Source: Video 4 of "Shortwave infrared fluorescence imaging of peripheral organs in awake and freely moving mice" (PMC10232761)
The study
The authors inject mice with shortwave infrared dyes and film them without anaesthesia or restraint, to test whether organs can be imaged and tracked non-invasively.

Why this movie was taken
It is an additional example of the four-channel experiment. Two awake cage mates (strain not given in the text seen) share an imaging chamber and are filmed ventrally. Four lasers (785, 892, 968, 1064 nm) fire in turn; one InGaAs camera collects emission through an 1150 nm long-pass filter. Intended labels: ICG, intestines (magenta, i.v., about 6 h before); JuloChrom5, macrophage-rich organs such as liver, bones and lymph nodes (red, i.v., 24 h before); Chrom7, blood vessels (green, i.v., 15-30 min before); JuloFlav7, peritoneal space (i.p., 30-45 min before; colour not stated, presumably blue). Dye excitation spectra partly overlap and no unmixing was applied. Single merged panel. Exposure 7.8 ms per channel frame, about 30 merged frames per second; no clock. Scale bar 1 cm.

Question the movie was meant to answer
How distinguishable are the four labels while two mice move freely together, and how do the mice behave?

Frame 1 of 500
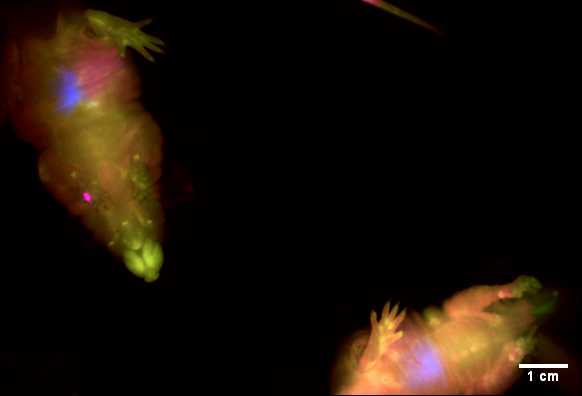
Two awake mice share the chamber, each carrying four dyes that trace different physiological compartments. Hepatocytes clear ICG from blood into bile, so after about 6 h it should mark the gut. Macrophages, including the liver's Kupffer cells, should hold JuloChrom5 after a day, while recently injected Chrom7 still circulates and JuloFlav7 lies in the peritoneal cavity. The experiment asks whether these compartments stay distinguishable while the mice move and interact without anaesthesia.

At the start the mice are apart, both with the belly exposed to the camera. One shows its body from splayed hind foot to muzzle; the cage mate's hind foot is sharp, but its head end is dim, perhaps because it is lifted from the floor. Each abdomen has a compact patch in the presumed JuloFlav7 channel, so this dye has probably not spread evenly through the peritoneal space. In the first mouse, ICG signal beside that patch fits bowel contents. Chrom7 and JuloChrom5 signals blend over much of both bodies, and without unmixing, liver, bone and vessels cannot be separated confidently; the first mouse's muzzle is weighted toward Chrom7, consistent with well-perfused skin. An intense ICG spot near its forepaw lies outside the gut, possibly excreted or spilled dye.

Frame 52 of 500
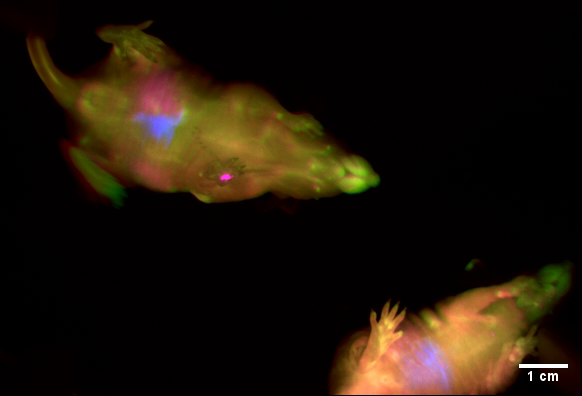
The first mouse reorients toward its cage mate and then steps forward, all within about 1.7 s. It holds still at first, then swings its head and forequarters around while a hind foot stays planted. The hindquarters follow, bringing the tail base into view, and the opposite hind foot is now off the floor in swing.

The cage mate's abdomen pulses about 5.5 times per second before it extends its head, and the first mouse's JuloFlav7 patch pulses at roughly 5 per second while its trunk is still. In rats, breathing faster than about 5 per second marks active sniffing and 1-4 per second passive breathing (PMC4235378), so both animals are probably sampling odours.

The intense ICG spot stays put while its forepaw bears weight, disappears as the limb swings, and reappears on the same paw when it lands almost 3 cm away. It therefore travels with the paw, most likely as contamination on the sole.

Turning also makes the JuloFlav7 patch wedge-shaped beside the ICG-labelled region, so trunk bending probably reshapes it; dye spread would be slower. The swinging foot's Chrom7-weighted look may come from sequential excitation during movement, not extra blood. The cage mate keeps its hind foot planted, perhaps lifting a forepaw. No contact occurs.

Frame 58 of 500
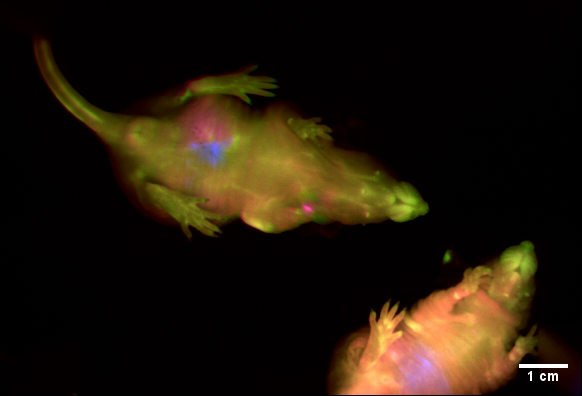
The first mouse walks toward its cage mate with diagonal limb coordination, completing most of a step in about 0.2 s. The swinging hind foot lands just behind the ICG-marked forepaw as the opposite forepaw takes support. These two stay planted while the other diagonal pair, the marked forepaw and opposite hind foot, swings forward together. In mice, spinal circuits linking the left and right sides and fore- and hindlimbs produce such alternation.

The ICG spot leaves with its forepaw and streaks forward nearly 2 cm, strengthening the contamination reading. The first hind foot loses its Chrom7-weighted look on landing and the second shows channel fringes only in swing, confirming that the earlier tint was motion between excitations. The JuloFlav7 patch narrows as the trunk moves but stays beside the ICG region.

The cage mate swings its head toward the approaching mouse, with one forepaw drawn near its chin and its hind foot planted. The muzzles close from roughly 4 to 2 cm, perhaps for social investigation, without contact.

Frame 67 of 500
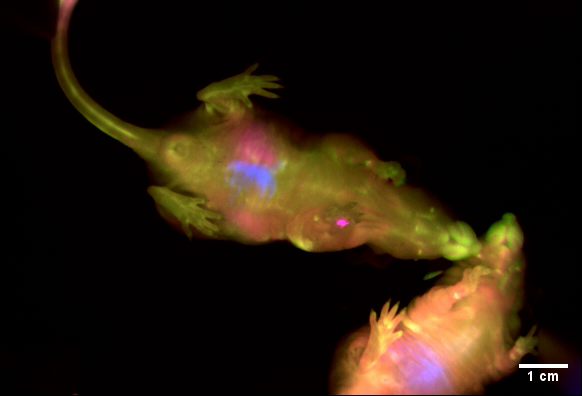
The first mouse closes the gap and brings its snout to the cage mate's throat or lower jaw, in about 0.3 s. The ICG-marked forepaw lands early and then stays fixed, as do both hind feet, while the trunk moves forward over them. The opposite forepaw lifts only near the end, so the final reach comes mainly from bending and extending the neck and forequarters. The muzzle creeps forward, then darts sideways at roughly 10 cm/s before stopping.

The cage mate keeps its visible feet in place and extends its muzzle about half a centimetre away from its earlier position. This is probably the start of facial sniffing, which in mice samples odours and engages the whiskers, although overlap without touch remains possible.

The JuloFlav7 patch broadens again beside the ICG region, supporting reversible reshaping by posture. A weaker reddish area emerges on its other side, perhaps more bowel. The distal tail's similar tint could be residue from tail-vein injection.

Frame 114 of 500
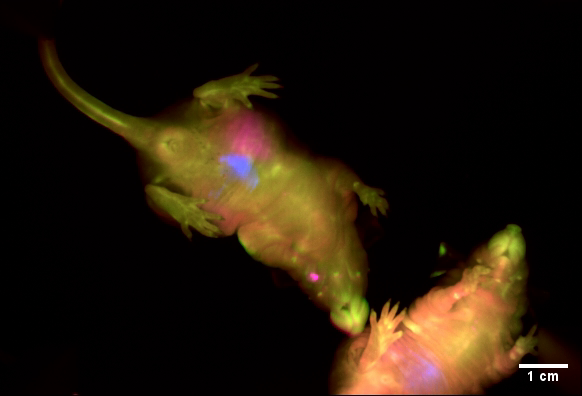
The first mouse leaves its cage mate's face after a brief encounter and carries its snout along the body to the hind foot, nearly 3 cm away, in about 1.6 s. It draws back first and pauses near the face, then sweeps its head across, mostly by bending the neck and trunk. Both hind feet stay planted, the free forepaw lands early and shifts once more midway, and the ICG-marked paw moves only at the end.

Throughout the pause and sweep its JuloFlav7 patch swells and shrinks with striking regularity, about 6.2 times per second over nine cycles, beside the ICG region. Trunk bending has no such beat, so this is most likely breathing. In rats, active sniffing runs at 5-10 per second and passive breathing at 1-4 (PMC4235378), so the investigator is probably sniffing, although its nostrils are not resolved. That fits social sampling.

The cage mate keeps its feet planted and barely turns its head, with no visible flight or attack. Its own abdomen has slowed to about 3.4 cycles per second, so it is probably not sniffing as intensely.

The investigator's Chrom7-weighted muzzle dims during the sweep and brightens beside the foot, which fits the head lifting and lowering, not changing blood flow.

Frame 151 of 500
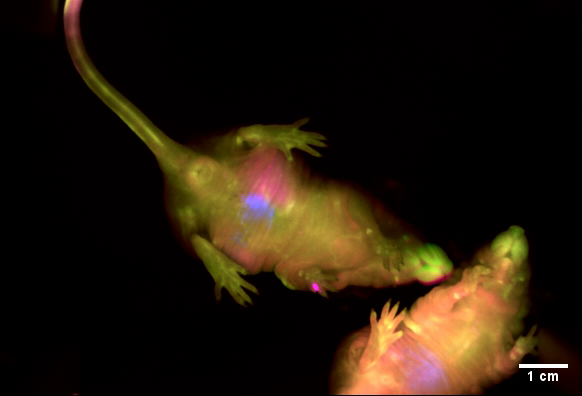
The first mouse leaves the hind foot and carries its snout back along the cage mate's flank to its upper chest, nearly 2 cm in about 0.4 s. This is probably continued social sampling. It first pivots the head and neck over planted hind feet, then follows with the body: one hind foot steps, then the other advances with the unmarked forepaw, again a diagonal pairing. The ICG-marked forepaw lands early and holds its place, a likely pivot for the turn.

At the chest the muzzle dims for about 0.4 s, then brightens with channel fringes, so the head probably lifted and dropped quickly; sniffing and contact remain unresolved. The cage mate stays nearly motionless, tolerating the approach without visible flight or attack.

The JuloFlav7 patch narrows as the hindquarters step and then broadens, still bordering the ICG region. The distal tail returns to view with its reddish tint, so this signal belongs to the tail, consistent with injection residue.

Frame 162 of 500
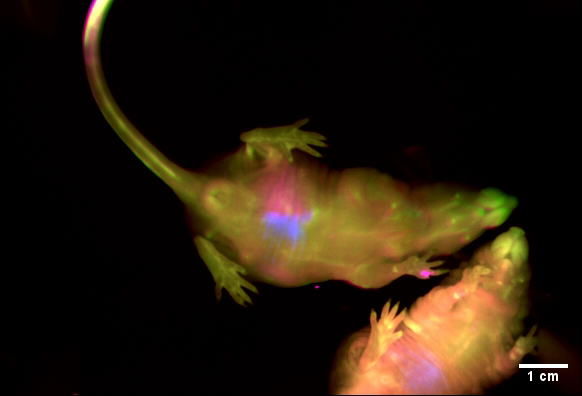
The first mouse moves from the cage mate's chest to its face, then swings its head past it, covering nearly 2 cm in about 0.4 s. Both hind feet stay planted while the trunk and head extend forward. The snouts come close or overlap midway, then separate, perhaps a brief nose-to-nose sampling; touch and sniffing remain unresolved. The cage mate stays still, neither following nor retreating.

The forelimbs step in sequence: the unmarked paw supports the chest while the ICG-marked paw swings more than 2 cm forward, and only after it lands does the unmarked paw seem to lift. A small ICG spot remains exactly where the marked paw had stood. That stretch of floor was bare and dark before the paw first landed there, so the paw itself has printed dye onto it. This confirms ICG contamination on the sole and leaves only its source open.

The JuloFlav7 patch splits briefly, then broadens as the trunk straightens, carried forward beside the ICG region. Changing folds or abdominal wall shape could explain this more easily than dye redistribution.

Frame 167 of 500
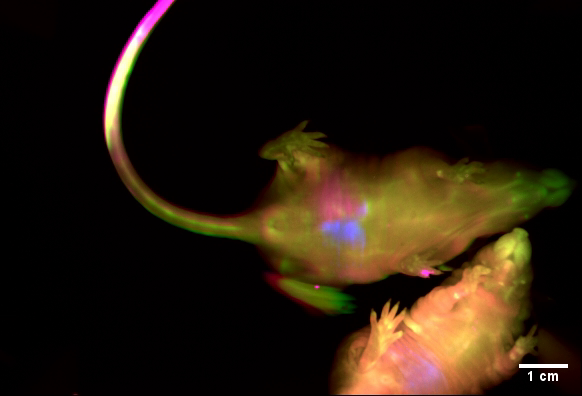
The first mouse walks on past its cage mate's snout, its trunk advancing about 1.2 cm in 0.17 s. The ICG-marked forepaw and the diagonally opposite hind foot carry the weight, that hind foot's heel rolling forward over planted toes. The unmarked forepaw reaches forward early and settles beside the neck. Its diagonal hind partner lifts only near the end and is still swinging, so the pair is offset rather than synchronous. The muzzle dims, probably as the head rises. The cage mate remains still, so the encounter has paused without visible retreat or pursuit.

The swinging hind foot passes over the small ICG spot without moving or hiding it, confirming a deposit on the floor.

The tail follows the hips, exposing an intense multichannel segment with a sharp proximal edge and an ICG-dominated stretch beyond. Both fit residue from tail-vein injections, perhaps at different sites; motion fringes only its edges. A Chrom7-weighted streak along the tail base may be a ventral caudal vessel.

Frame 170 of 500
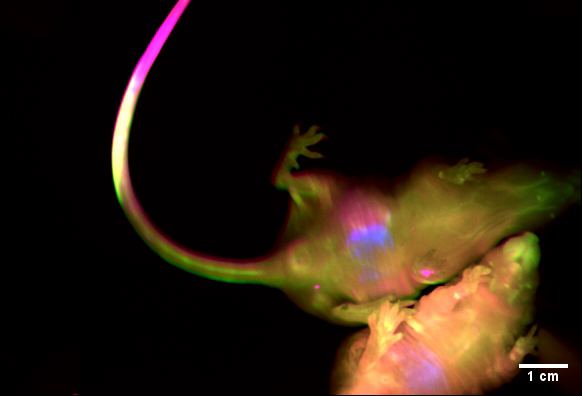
The first mouse completes its hind step and shifts its weight sideways toward the cage mate, all in about 0.1 s. The swinging hind foot darts forward first, then settles beside or over the cage mate's hind foot and loses its motion fringes. The hips and tail base swing about 1 cm toward that new support while the opposite hind foot keeps its toes planted and raises its heel, a late-stance push-off. Both forepaws stay in place as the trunk passes over them and the head leaves view. The cage mate keeps its feet planted; its muzzle moves only slightly, perhaps nudged by the passing body, with no visible retreat or attack.

The JuloFlav7 patch travels with the abdomen and gains a weaker extension toward the cage mate's side, too quickly for dye spread; trunk twisting or moving folds probably expose it. The intense tail segment keeps its distance from the tail base as the tail sweeps, supporting local residue, while the floor ICG spot remains fixed beneath the passing hindquarters.

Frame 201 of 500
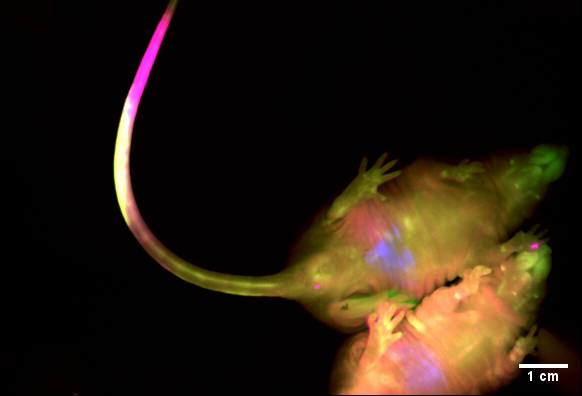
The first mouse completes its stride and then pauses: first its far hind foot and then the marked forepaw swing forward, both done by about 0.2 s, the forepaw landing against or over the cage mate's muzzle. This diagonal pair moves in sequence, the hind foot landing as the forepaw leaves, so the slow stride is no longer a synchronous trot. All its visible feet then hold for over half a second. Near the end it brings its head back into view, turned away from the cage mate, and the hind foot beside the cage mate gains motion fringes, suggesting a new step. The cage mate's muzzle shifts a few millimetres, probably nudged by the paw, with no visible flight or attack.

The JuloFlav7 patch changes outline even during the pause, so abdominal wall movement, perhaps breathing, may reshape it too.

With the tail still, its ICG stretch ends before the dim tip, supporting local injection residue. The streak along the tail base persists but mixes Chrom7 and JuloChrom5 signal; my earlier Chrom7 weighting was partly motion. The marked paw leaves no second visible floor spot, so printing is not consistent.

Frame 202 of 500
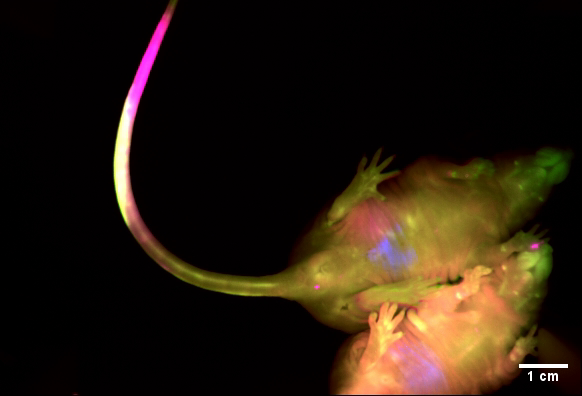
The first mouse is now in mid-step with the hind foot beside its cage mate, which confirms the step suspected at the end of the pause. In one frame, about 0.03 s, the toes travel roughly 0.6 cm forward along the flank, close to 20 cm/s. Hip and knee flexors are probably driving this swing. The unmarked forepaw, its diagonal partner, shifts only slightly but gains motion fringes, so it may be starting to lift; this again fits an offset diagonal pairing. The ICG-marked forepaw and the opposite hind foot stay planted as the supporting pair, the latter shifting its toes only slightly.

The cage mate's hind foot loses its motion fringes as the passing foot moves clear. It was probably nudged, since its muzzle and other feet stay still.

The JuloFlav7 patch loses much of its extension toward the swinging leg in this single frame. Lifting the thigh probably refolded or covered the abdominal wall there, since dye could not redistribute so fast.

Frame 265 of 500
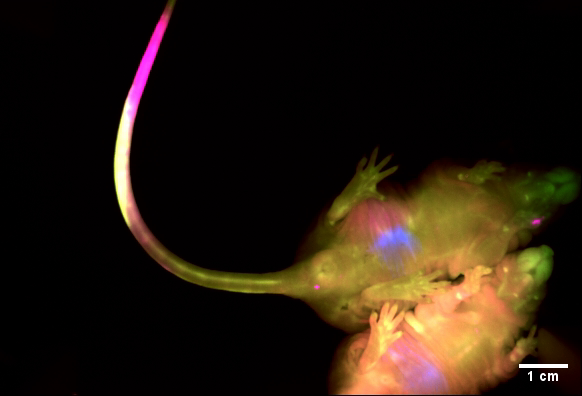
The first mouse finishes its step, withdraws the marked forepaw from its cage mate's face, and then rests against the other's flank. Within about 0.1 s the swinging hind foot has landed, and the unmarked forepaw settles about 0.2 cm ahead, supporting the suspected diagonal pairing. At about 0.5 s the ICG-marked paw draws back about 0.5 cm to beneath its owner's chin, perhaps lifted, as the head swings slightly toward the cage mate. From about 0.7 s all visible feet and the tail hold still. The cage mate keeps its position once freed, so close body contact is probably tolerated. No ICG mark is visible on its muzzle, so the paw transferred little dye or never pressed on it.

Between about 0.9 and 1.8 s the JuloFlav7 patch brightens and broadens along the ICG border although the feet stay planted, so the abdomen is probably settling toward the floor. On top of this slow change it pulses a little over twice per second, most likely breaths. The cage mate's abdomen also pulses, somewhat faster at about 2.7 per second. Both rates lie within the 1-5 per second band of rhythms locked to nasal breathing in awake immobile mice (PMC5368652).

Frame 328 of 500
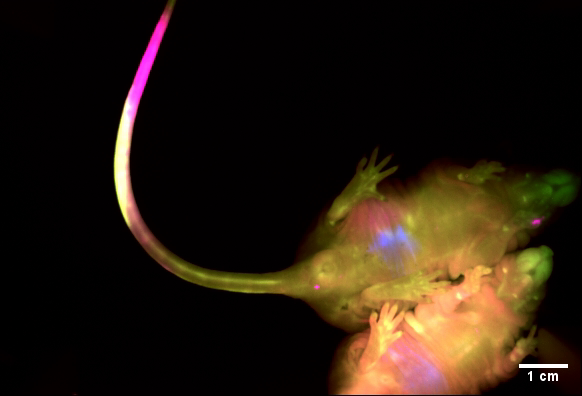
Both mice keep resting flank to flank for another 2.1 s, so this is sustained, mutually tolerated contact, perhaps huddling or a pause in exploration. The first mouse's feet and tail stay planted, and its ICG-marked paw stays beneath its chin. The cage mate also holds its place; each muzzle shifts by only a millimetre or so, and neither animal investigates or withdraws.

Both abdomens keep moving inside this still posture. The first mouse's JuloFlav7 patch fills in and broadens, then reopens into two lobes, about 2.3 times per second, shifting by about 1.5 mm beside the ICG region and returning to nearly the same outline after each pulse. Each pulse is brief and followed by a longer still phase. This is the pattern of quiet breathing: the diaphragm probably pushes the viscera against the abdominal wall at each breath. Gut motility is not needed to explain so regular a beat. The cage mate's abdomen pulses on its own rhythm, about 2.5 per second.

The tail's dye boundaries and the floor ICG spot do not shift, as expected of local residue and a deposit.

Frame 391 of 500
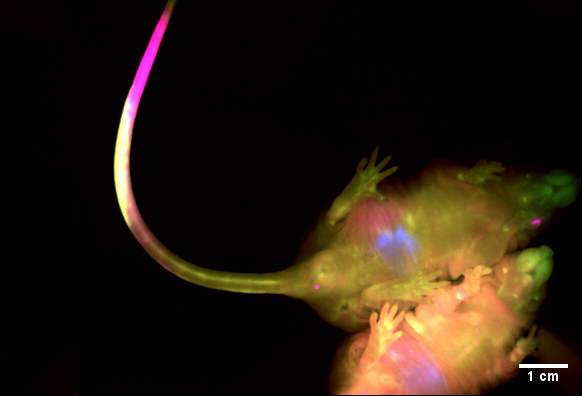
The two mice simply keep resting flank to flank for another 2.1 s, extending the quiet contact to more than 5 s. All visible feet and the tail stay planted, the ICG-marked paw remains under its owner's chin, and neither muzzle makes a clear move. This strengthens the case for mutual tolerance, though huddling and a pause in exploration still look alike.

Breathing is the only clear activity, and both animals show it. The first mouse's JuloFlav7 patch shifts by about 1.5 mm and its lobes fill and reopen about 2.7 times per second beside a steady ICG border. The cage mate's abdomen pulses at about 2.8 per second, so even side by side each keeps its own rhythm.

The stillness also tests the labels. Chrom7 and JuloChrom5 remain blended across both trunks, so motion alone cannot explain their overlap; spectral crosstalk or shared tissue distribution probably contributes. Both muzzles stay Chrom7-weighted relative to the trunks, so this contrast is not a motion artefact. The cage mate's trunk is more JuloChrom5-weighted, perhaps reflecting a different dose or uptake.

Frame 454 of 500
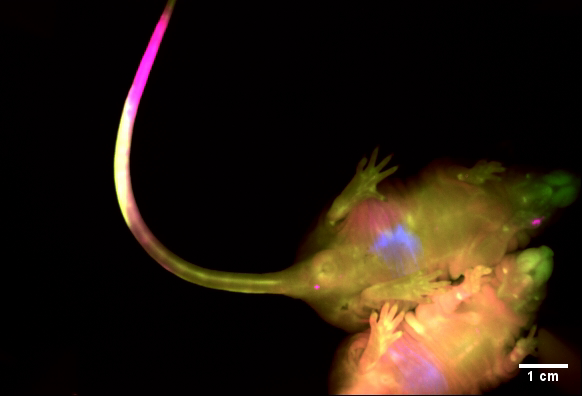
The mice remain at rest flank to flank for another 2.1 s, bringing this quiet contact to more than 7 s. All visible feet, both muzzles and the tail hold their places, so neither animal resumes investigation or withdraws. Whether this is huddling or just a pause remains undecided.

Both animals keep breathing quietly, the first mouse at about 2.8 and the cage mate at about 3 cycles per second. With each breath the first mouse's JuloFlav7 patch fills between its lobes, then shrinks back to about the same minimum. The patch shows no lasting drift, so settling of the belly or a bowel shift is not needed to explain it.

Throughout this rest the dye stays compact in the lower abdomen, a usual site for intraperitoneal injection. Some may therefore be held in a local pocket, or even in the abdominal wall, rather than mixing freely with peritoneal fluid. JuloFlav7 and ICG remain distinguishable in this mouse, whereas the cage mate's abdominal signals blend even at rest.

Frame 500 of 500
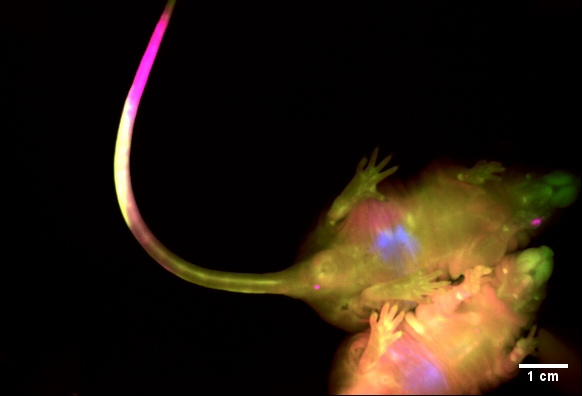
The mice stay at rest flank to flank for the last 1.5 s, so their quiet contact lasts about 9 s in all. Feet, tail and muzzles hold their places, with no renewed investigation or withdrawal. Mutual tolerance is clear, but the movie ends without separating huddling from a pause.

Both abdomens still pulse, now about three times per second in each mouse. The first mouse's JuloFlav7 patch widens and narrows through about four such cycles beside the ICG region, so differences between single moments mostly reflect where they fall in a breath. The rates stay within the 1-5 per second range of rhythms locked to nasal breathing in awake, immobile mice (PMC5368652), which fits quiet wakefulness without excluding drowsiness. The patch never spreads away from its site, which still fits a local pocket of dye.

JuloFlav7 and ICG remain separable in this mouse and only partly so in its cage mate, while Chrom7 and JuloChrom5 stay blended across both trunks. Rest removes motion fringes but not that overlap, so vessels and macrophage-rich organs cannot be reliably told apart here.

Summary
Each mouse should carry four dyes sorted by physiology: hepatocytes pass ICG through bile into gut, macrophages retain JuloChrom5, Chrom7 circulates, and JuloFlav7 enters the peritoneal cavity. One mouse supplied nearly all the locomotion. It turned toward its cage mate by 1.7 s, then approached with mostly diagonal limb pairing, reaching its throat or lower jaw at about 2.2 s. It carried its snout to the hind foot by 3.8 s while its abdomen pulsed about 6 times per second, a sniffing rate, then to the chest by 5.0 s and past the face by 5.4 s. It walked alongside, paused for over half a second, took a final step at 6.7 s and settled by about 7.4 s. The cage mate moved its head but neither fled nor attacked; its abdominal rhythm fell from about 5.5 per second at the start to 3.4 and then about 2.9 while it was investigated. Both then rested flank to flank until 16.6 s, each breathing quietly on its own rhythm at about 2-3 per second, which reshaped the first mouse's JuloFlav7 patch at every breath.

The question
The movie answers it partly. JuloFlav7 and ICG stay distinct in the first mouse during turning (frame 114), walking (170) and rest (265-500), but separate only partly in the cage mate. Chrom7 and JuloChrom5 blend across both trunks even at rest, so liver, lymph nodes and vessels cannot be reliably assigned; spectral overlap and shared distribution are both possible. Fast limb movement adds channel fringes (52, 58, 202), but these do not explain the blending at rest. Behaviour is clearer: approach and investigation (67-162), passing (167-202), then about 9 s of tolerated close contact (223-500). Breathing rate adds a physiological measure of state. Huddling and a simple pause look alike, and one pair cannot establish typical behaviour.

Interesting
The dyes report breathing without any sensor. The first mouse's abdomen pulses at about 6.2 per second while it investigates (frames 68-111) and 2-3 per second at rest; in rats, active sniffing runs at 5-10 and passive breathing at 1-4 per second (PMC4235378). I am confident of the rates, less so that the fast one is sniffing. Filming with a nasal pressure sensor would test it.

JuloFlav7 stays in a compact lower-abdominal patch in both mice, suggesting a local pocket, binding near the injection site or a partly missed intraperitoneal injection. In the paper's other four-channel movie one mouse shows a broader spread, so delivery probably varies between injections. Time-lapse after injection, then dissection or tomography, would test it.

The first mouse's distal tail holds an intense multichannel segment adjoining an ICG-dominated stretch, and a similar intense segment appears in the other movie. Dye left outside the vein is likely, and would lower the circulating dose; slow venous clearance is an alternative. Comparing tail and catheter injections, with blood dye measurements and tail sections, would distinguish them.

The intense ICG spot travels with a forepaw, which printed a lasting ICG spot on floor that had been bare. Surface contamination is therefore clear; its source could be faeces containing biliary ICG or spilled dye. Swabbing the floor and imaging faeces over time would show whether ICG excretion creates misleading signals in shared chambers.

